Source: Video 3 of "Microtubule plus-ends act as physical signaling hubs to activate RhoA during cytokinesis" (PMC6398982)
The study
The authors use live-cell TIRF microscopy of dividing Drosophila S2 cells to follow where cytokinesis regulators are in relation to microtubules and the cell cortex, and test how those regulators affect contractility at the cortex.

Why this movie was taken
It is part of the basic description of centralspindlin, a complex of the kinesin MKLP1 and RacGAP50C. An S2 cell with no drug or RNAi treatment mentioned co-expresses RacGAP50C-EGFP and Tag-RFP-T-α-tubulin (microtubules). Cells are flattened on concanavalin A-coated glass; TIRF shows only what lies close to the bottom surface. Layout: top left, microtubules (grey); top right, RacGAP50C (grey); bottom left, merge (RacGAP50C green, microtubules red); bottom right, clock in min:s, from 00:00 to 15:44. Frames were taken every 5 s after anaphase onset; the caption does not say whether clock zero is anaphase onset. Scale bar 5 µm.

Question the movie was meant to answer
Where is RacGAP50C relative to the microtubules as the cell divides, and does its distribution change over time?

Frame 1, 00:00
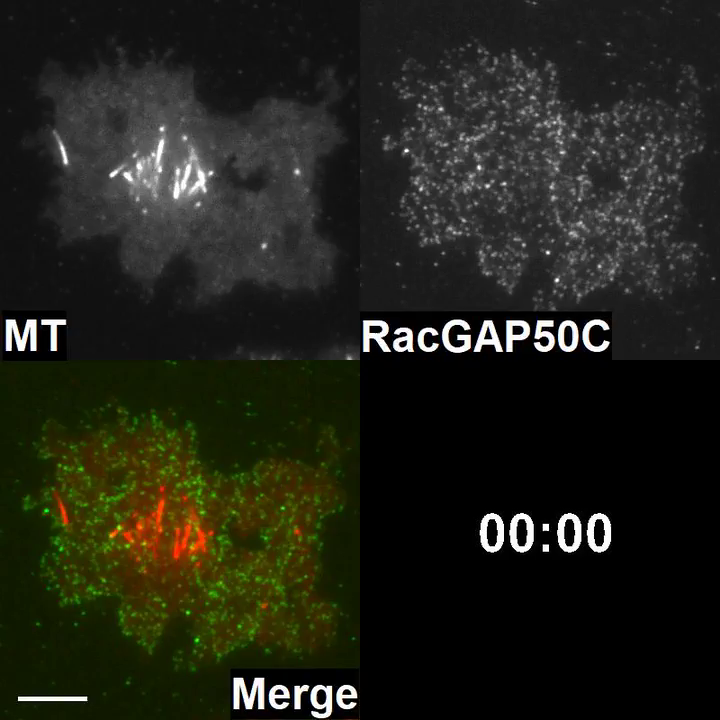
A dividing S2 cell must place its contractile ring midway between the separating chromosome sets, and centralspindlin helps link the spindle to that decision. Its kinesin, MKLP1, walks toward microtubule plus ends when bound to RacGAP50C, and bundles microtubules (PMC4838857). Its partner RacGAP50C can bind the RhoGEF Pebble (Ect2 in vertebrates), which activates Rho1 and so drives actin assembly and myosin II contraction beneath the membrane. In other work, falling Cdk1 activity at anaphase frees centralspindlin to engage microtubules, Aurora B promotes its clustering, and Polo promotes its binding to Pebble. The movie asks whether RacGAP50C reaches the cortex along microtubules, stays on the membrane independently of them, or shifts between the two.

At the start, RacGAP50C is spread over the whole adherent cortex as small discrete puncta, with no clear equatorial band and no obvious preference for microtubules. Few microtubules reach the basal cortex: short segments cluster in the central region, probably the lower edge of the spindle and some astral microtubules, with one isolated segment near the cell margin. Most of the spindle presumably lies above the TIRF field. With one compact microtubule group and no separated asters, the cell has probably not yet entered anaphase, though chromosomes are not visible; the notches in its outline could simply reflect uneven spreading rather than a furrow.

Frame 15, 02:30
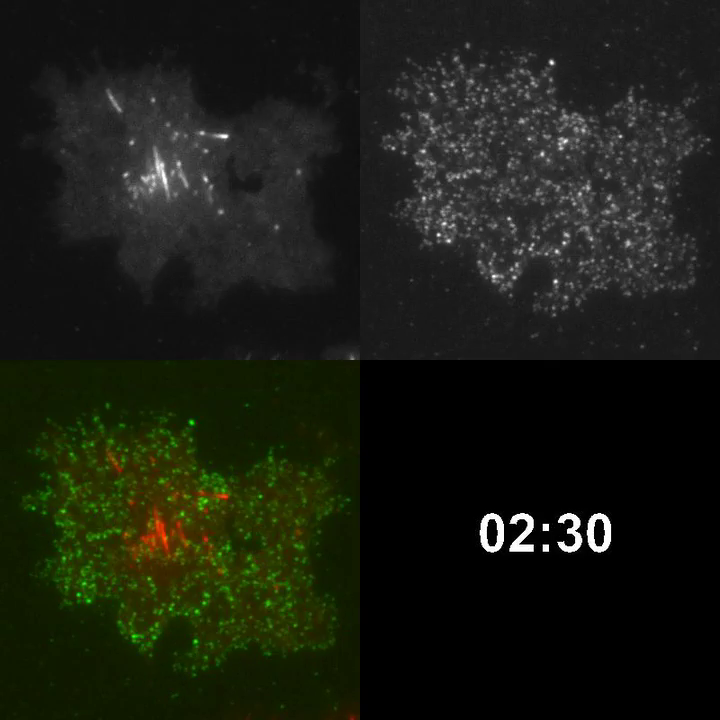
The microtubules touching the basal cortex are being replaced quickly while RacGAP50C stays broadly distributed, so the cortex still shows no stable pattern. The central group remains throughout, but its segments differ every 30 s, and isolated segments come and go nearer the margin. This fits astral or spindle microtubules growing down to the membrane, then shrinking or lifting away; the many tubulin dots are probably tips meeting the membrane steeply. The weaker cluster at 02:30 is poor evidence for microtubule loss, because the surrounding tubulin haze dims too.

RacGAP50C puncta still cover the adherent surface. A few denser patches appear, one beside a peripheral microtubule but another with none in view, so they do not show microtubule-based delivery. Centralspindlin therefore appears able to occupy the cortex without visible microtubules, probably bound to the membrane; in worm embryos its RacGAP subunit binds membrane through a C1 domain (PMC4552957).

The cell neither furrows nor elongates, and its microtubule cluster has not split apart. The 30 s sampling also differs from the 5 s the caption gives for anaphase, so the cell is probably still before anaphase.

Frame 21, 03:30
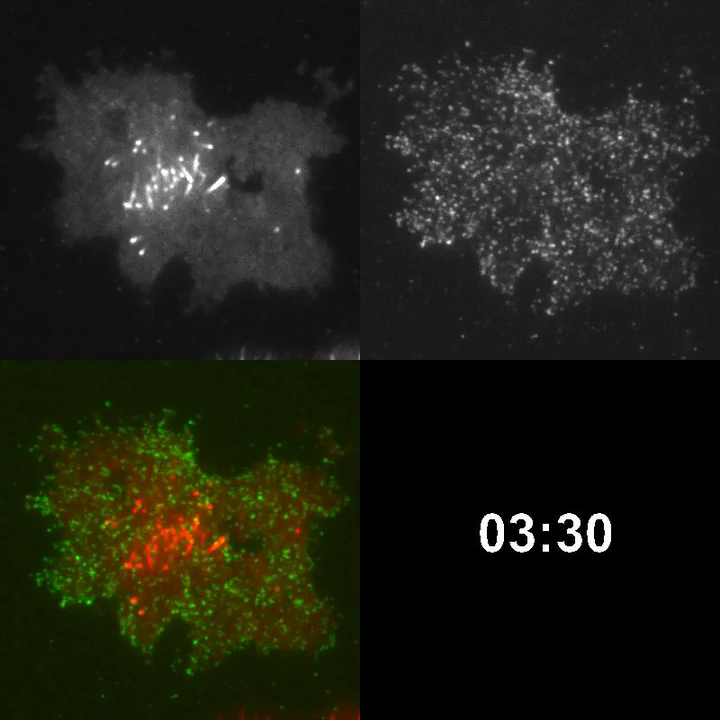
More microtubule ends are probably probing the basal cortex around the spindle, but RacGAP50C has not followed them into a pattern. The compact group seen at 02:30 has become a broader, slanting band of short segments, with bright dots and stubs scattered around it; the two long peripheral segments are gone, and others have appeared near the non-adherent gap. The short, bright-ended shapes suggest that microtubules are meeting the membrane at an angle. Tubulin haze is also brighter throughout the cell, so the stronger microtubule signal alone does not show added polymer.

RacGAP50C still covers the adherent surface. The patch that lay beside a microtubule at 02:30 has dispersed, while a looser concentration now lies along a margin with no microtubule in view. Such patches are therefore short-lived so far. A few puncta overlap microtubule segments, but at this density chance could explain that. With no furrow or separated asters, anaphase remains unconfirmed.

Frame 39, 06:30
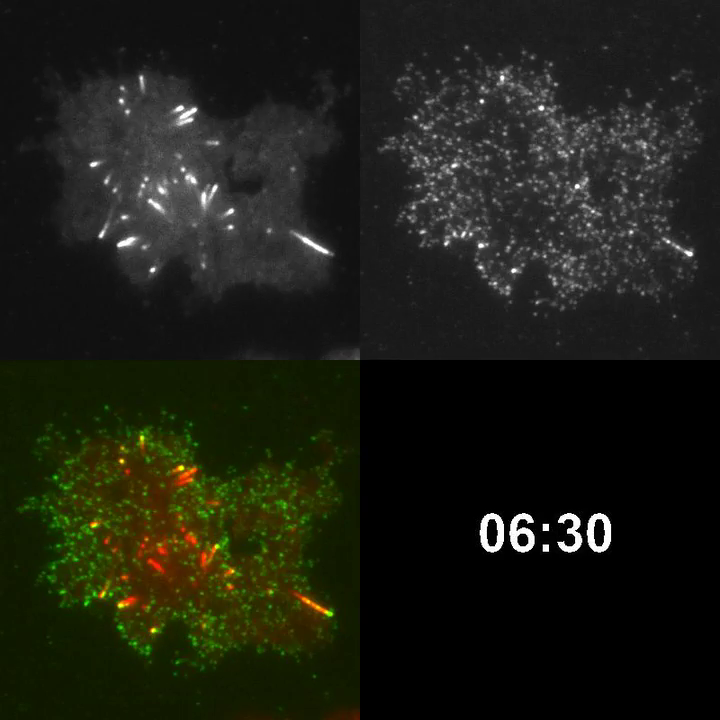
RacGAP50C has begun to concentrate on microtubule ends, the first clear link between the two in this cell. The central microtubule group stays compact until about 05:00, loosens by 05:30, and by 06:30 has given way to scattered segments, many pointing outward toward the margin. This probably marks anaphase onset, when falling Cdk1 activity lets astral microtubules lengthen and centralspindlin engage them, although chromosomes are not visible.

Bright RacGAP50C spots now sit at the outer ends of several peripheral segments, while many central ones carry little. The long peripheral microtubule or bundle shows only weak RacGAP50C at 06:00, but 30 s later is decorated along its length and brightest at its outer end. Asters point their plus ends outward, so MKLP1 transport or tip capture could explain this. Puncta still cover the cortex, so this pool adds to the membrane population; no equatorial band or furrow is evident.

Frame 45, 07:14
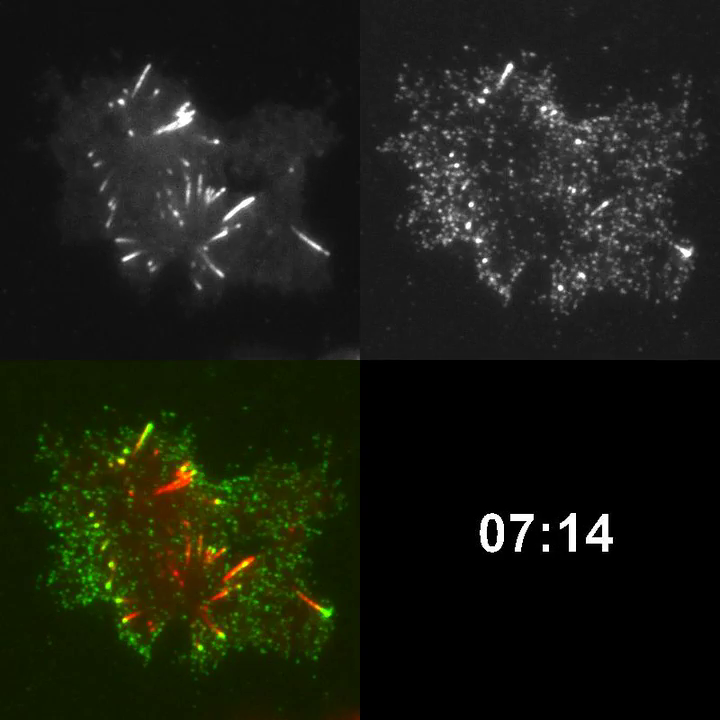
Centralspindlin is now being concentrated at the outer ends of astral microtubules, and the microtubules themselves have resolved into two radial groups, probably the separating asters. One fans out near the upper margin and a larger one lies lower in the cell. This supports anaphase, as does the break in the 30 s sampling after 07:00, which may mark the operator's switch to faster imaging.

On the long peripheral microtubule, RacGAP50C has gone from decorating the length at 06:30 to a bright cap by 07:00. By 07:14 the cap has widened into a small fan, broader than the microtubule end. That fits plus-end-directed MKLP1 movement followed by local clustering or transfer to the membrane, though capture from the cortex could give the same picture. The upper microtubule has also lengthened and gained RacGAP50C along its outer part.

Cortical puncta are sparser beneath the asters, perhaps because tips are drawing on that pool. No equatorial band or furrow has formed.

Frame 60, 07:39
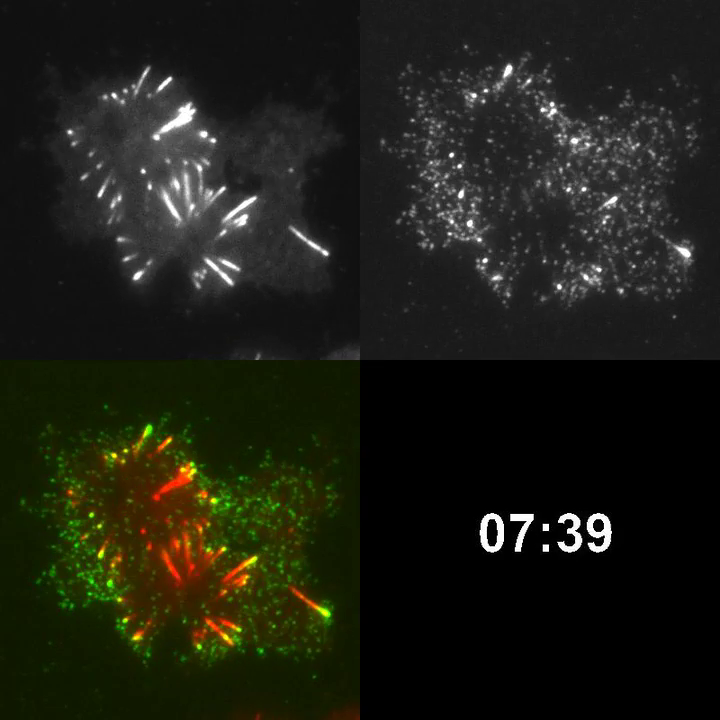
The two asters are growing across the basal cortex, and the membrane beneath each is losing RacGAP50C. The 5 s sampling now evident matches the caption's post-anaphase rate, so anaphase is well supported. Between 07:14 and 07:39 the lower aster fills out into a near-complete radial array, including a fan directed toward its partner, while a ring of short ends develops around the upper one.

RacGAP50C remains concentrated at many outward-facing tips, and puncta are still dense beyond them; the inner fan carries little. Two sparse zones now coincide with the asters, the upper one clearer: RacGAP50C there has fallen to about a third of its 05:00 level. Membrane lifting out of the TIRF field is unlikely to explain this, because tubulin haze has dropped only by about a quarter there, and has dropped more in the distant lobe, which keeps most of its puncta. MKLP1 carrying complexes outward, or tips capturing membrane complexes, could explain the clearing, though neither transfer is resolved.

The long peripheral microtubule barely changes length but keeps its RacGAP50C cap, with a faint trail behind it, so sustained enrichment does not require ongoing growth. There is still no equatorial band or furrow.

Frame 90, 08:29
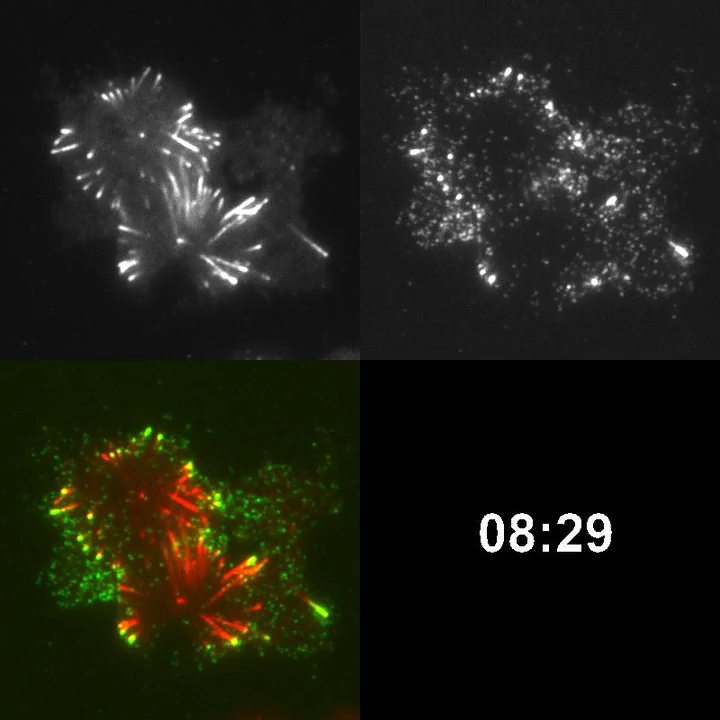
Centralspindlin is starting to favour the region between the asters, the first hint of an equatorial pattern. The lower aster's inner fan lengthens toward its partner, and RacGAP50C, weak there at 07:39, gathers into a diffuse patch along the outer part of this fan by 08:29. Dense puncta also persist on the flank between the asters and near the opposite notch. These patches do not yet join into a band. MKLP1 moving outward or clustering where opposing microtubules overlap could build the central patch, although overlap polarity is not resolved.

Beneath both asters the cleared zones widen and sharpen, bordered by bright RacGAP50C on microtubule tips. In the distant lobe, puncta dim somewhat but stay about as numerous, so true clearing is confined to membrane beneath the asters; bleaching may explain the dimming.

The long peripheral microtubule loses about two thirds or more of its shaft signal within 5 s at 07:54, yet keeps almost its full length and its RacGAP50C cap, and partly brightens again from 08:14. A bundle shedding a partner microtubule, or a shaft lifting slightly from the membrane, would look like this. Either way, the cap does not depend on how much tubulin lies close to the cortex behind it. No furrow ingression is evident.

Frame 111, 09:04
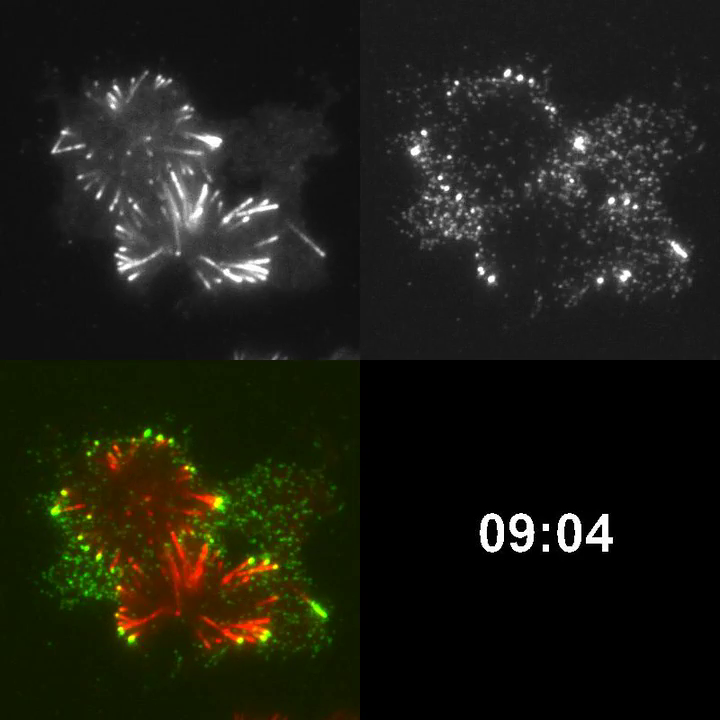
Centralspindlin is consolidating at selected astral microtubule ends instead of filling in a continuous equatorial band. On the upper aster's flank facing the interaster region, several separate microtubules draw together between 08:34 and 09:04 into a wedge with a shared tip, and the loose RacGAP50C patch there compacts into one bright cap. Crosslinking of neighbouring plus ends by clustered MKLP1 could produce this, as could new growth toward a shared cortical site. Caps also persist on the lower aster's outward bundles.

The patch over the lower aster's inner fan does not build. By 09:04 that fan consists of fewer, bolder microtubules carrying little RacGAP50C, with puncta scattered near their ends, so the equatorial hint at 08:29 remains tentative.

Cleared zones persist beneath both asters, where puncta are now two to three times sparser than in the densely dotted distant lobe. That contrast argues against bleaching as the main cause of clearing. The peripheral cap also persists, and no furrow is evident.

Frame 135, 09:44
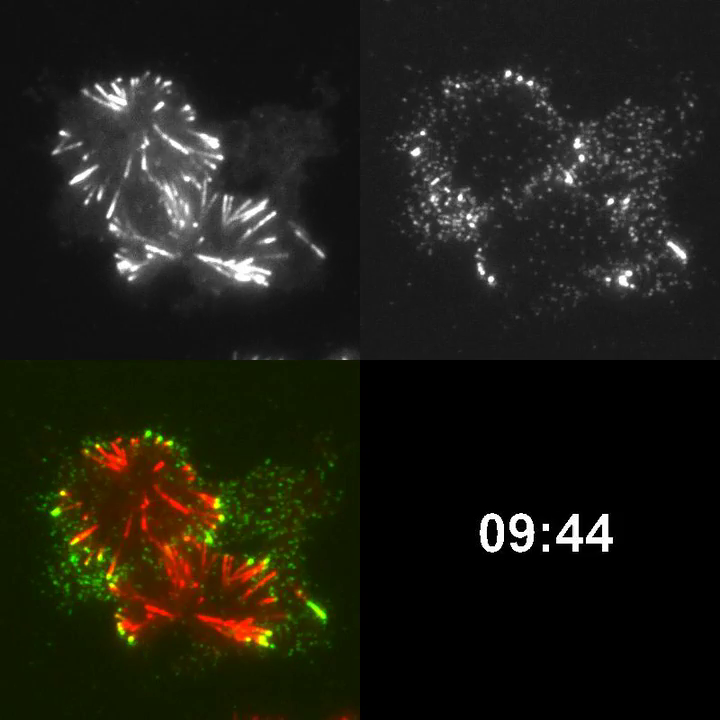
Centralspindlin is now gathering on both flanks of the zone between the asters, which makes an equatorial pattern more convincing than at 09:04. On the flank facing the distant lobe, the single bright cap gives way to a short row of RacGAP50C clusters on neighbouring microtubule tips, stepping inward between the asters. The wedge therefore did not hold as one bundle, so the consolidation I described was temporary. On the opposite flank, brighter clusters appear among the puncta where microtubules from both asters arrive.

Between these flanks, a thin, uneven trail of puncta separates the two cleared zones, while long microtubules from the upper aster now reach toward its partner. Outward delivery by both asters would probably leave RacGAP50C where their territories meet, though local capture remains possible.

Selection for the equator is incomplete: caps persist on poleward tips and on the isolated peripheral microtubule. No furrow is evident.

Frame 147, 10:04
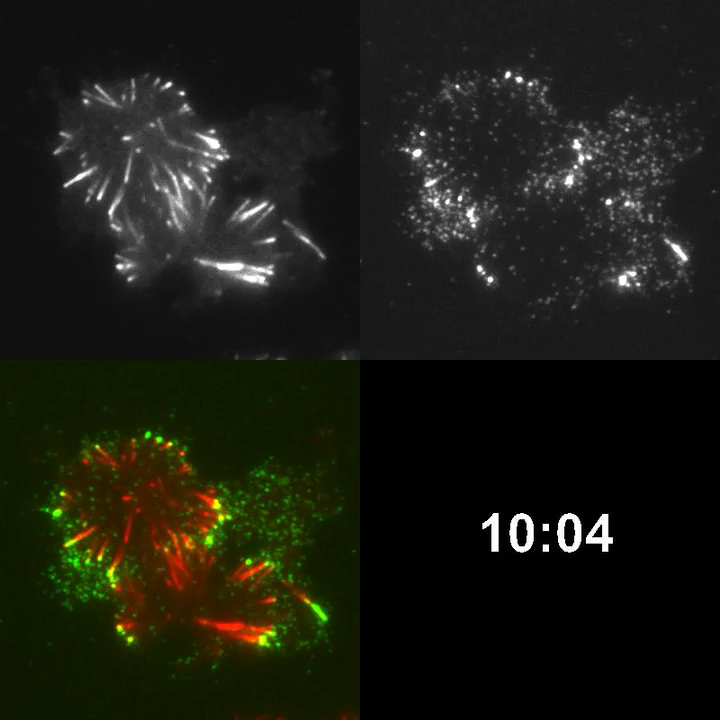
Centralspindlin is holding its place while the microtubules around it turn over, and selectivity for stable, RacGAP50C-bearing ends may be starting. The lower aster thins between 09:54 and 10:04: the bundle running from its centre toward the flank breaks into fragments and vanishes, and its outward fan drops to a few microtubules. Those remaining mostly end in RacGAP50C caps. Centralspindlin may protect these ends from shrinkage, or long-lived ends may simply accumulate more of it. Microtubules lifting out of the TIRF field could account for some of the loss.

On the flank facing the distant lobe, the row of tip clusters persists, and RacGAP50C puncta thicken just inside it, where inner-fan microtubules end. The opposite flank keeps its dense patch, but the trail between them remains sparse, so the equatorial pattern is still two-sided and not a band.

The peripheral microtubule's shaft becomes visible further inward while its cap stays put, supporting a cap independent of shaft visibility. Poleward caps persist, and no furrow is evident.

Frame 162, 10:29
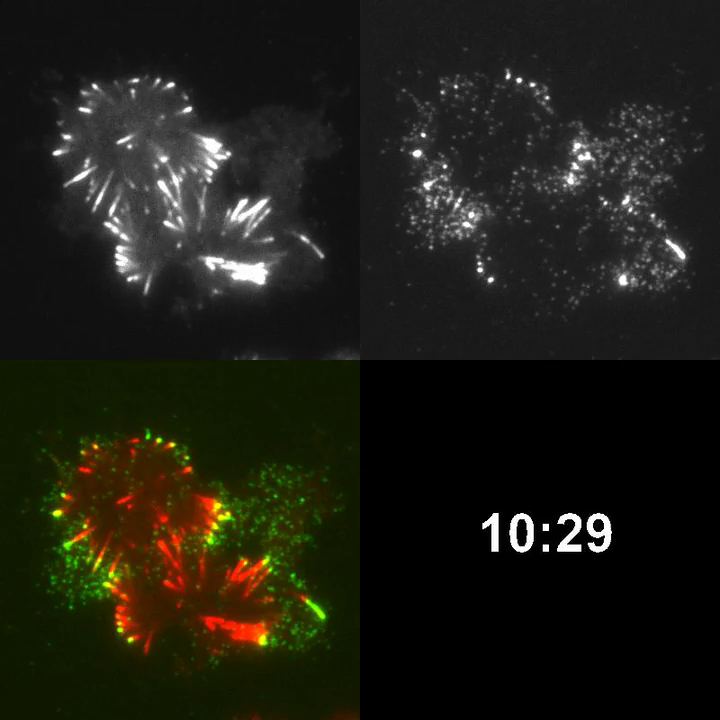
The asters are renewing their microtubules while centralspindlin holds at the tips, so the thinning at 10:04 was temporary and gives only weak support for selective survival of capped ends. In the lower aster, the few ends on its free margin fill out by 10:29 into a comb of short, parallel microtubules. The RacGAP50C spots there go from a pair or so to a short row, so newly arrived ends probably acquire their own clusters, although a longer microtubule beside them carries little.

On the opposite side of this aster, the thick bundle's inner shaft fragments by 10:14 while its outer end thickens. RacGAP50C there tightens into one bright cap, leaving the shaft nearly bare, as plus-end accumulation predicts. The upper aster loses several long inner microtubules but keeps a rim of short ends and its caps.

Both equatorial flanks persist, but the trail between them stays sparse. Poleward and peripheral caps remain, and no furrow is evident.

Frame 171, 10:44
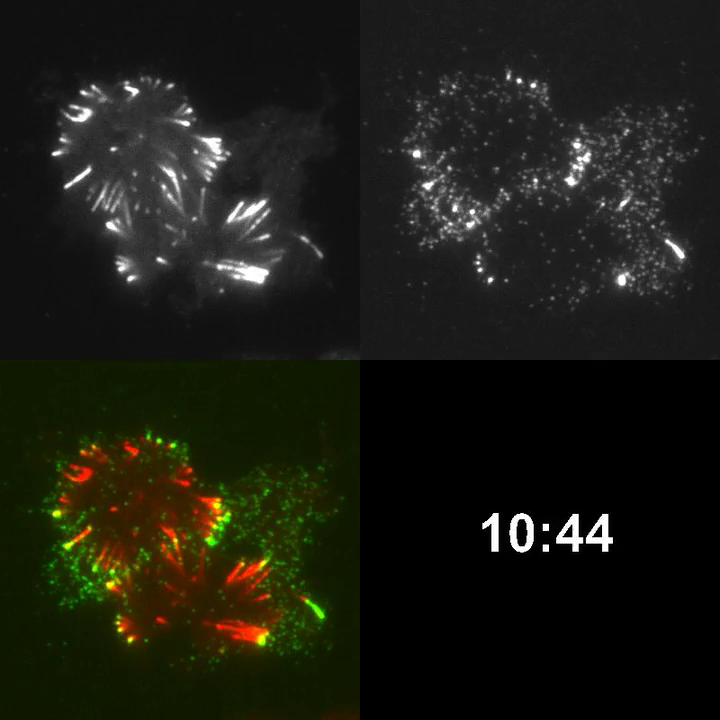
Microtubule turnover is again sparing ends that carry centralspindlin, which modestly revives the selective-survival idea I downgraded at 10:29. On the lower aster's free margin, the longer microtubule with little RacGAP50C is gone by 10:34, and by 10:44 the comb beside it has shrunk to a few segments. RacGAP50C spots still mark that edge, so clusters may protect their ends from shrinkage or remain on the membrane as microtubules leave. Older ends may simply have had longer to accumulate it.

At the upper aster's margin, a poorly decorated microtubule bends into a hook by 10:39. It may be growing against the cell edge and buckling, although two converging microtubules could look similar.

Between the asters, the puncta form a somewhat more continuous arc linking the two flanks, where opposing microtubules end. This strengthens the equatorial pattern, but the arc remains far weaker than the flanks. Poleward and peripheral caps persist, with no furrow evident.

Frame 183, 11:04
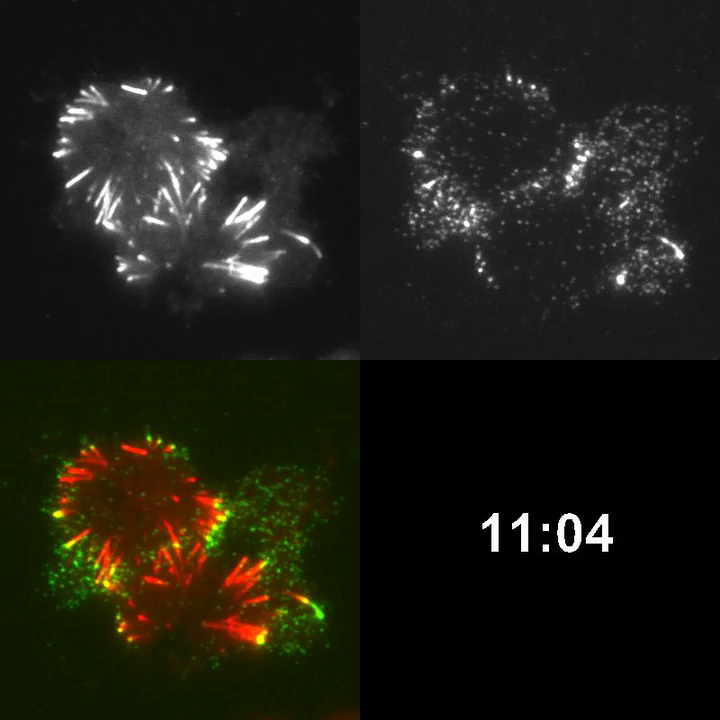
The lower aster is rebuilding its microtubules toward its partner, but centralspindlin has not yet gathered along that front. Between 10:44 and 11:04 a few long microtubules give way to a wider fan diverging from the lower aster's centre, while the upper aster is reduced mostly to a rim of short ends. RacGAP50C is scarce on the fan, and puncta lie only in a thin arc near its tips. New microtubules have probably not had time to accumulate complexes, or their orientation offers MKLP1 few stable ends.

Both flanks persist; facing the distant lobe, the tip clusters form a row along the microtubule ends. On the lower aster's free margin the row of four RacGAP50C spots stays in place with the few short microtubules left there. Some spots dim by about a third while a neighbour strengthens. Capped ends outlasting the rest of the comb fits protection, but does not prove it.

The hook at 10:39 breaks into separate straight segments by 10:54, making neighbouring microtubules at least as likely as buckling. The peripheral microtubule's shaft reappears further inward, its tip still capped, and RacGAP50C also gathers on a bright stretch nearer its inner end. No furrow is evident.

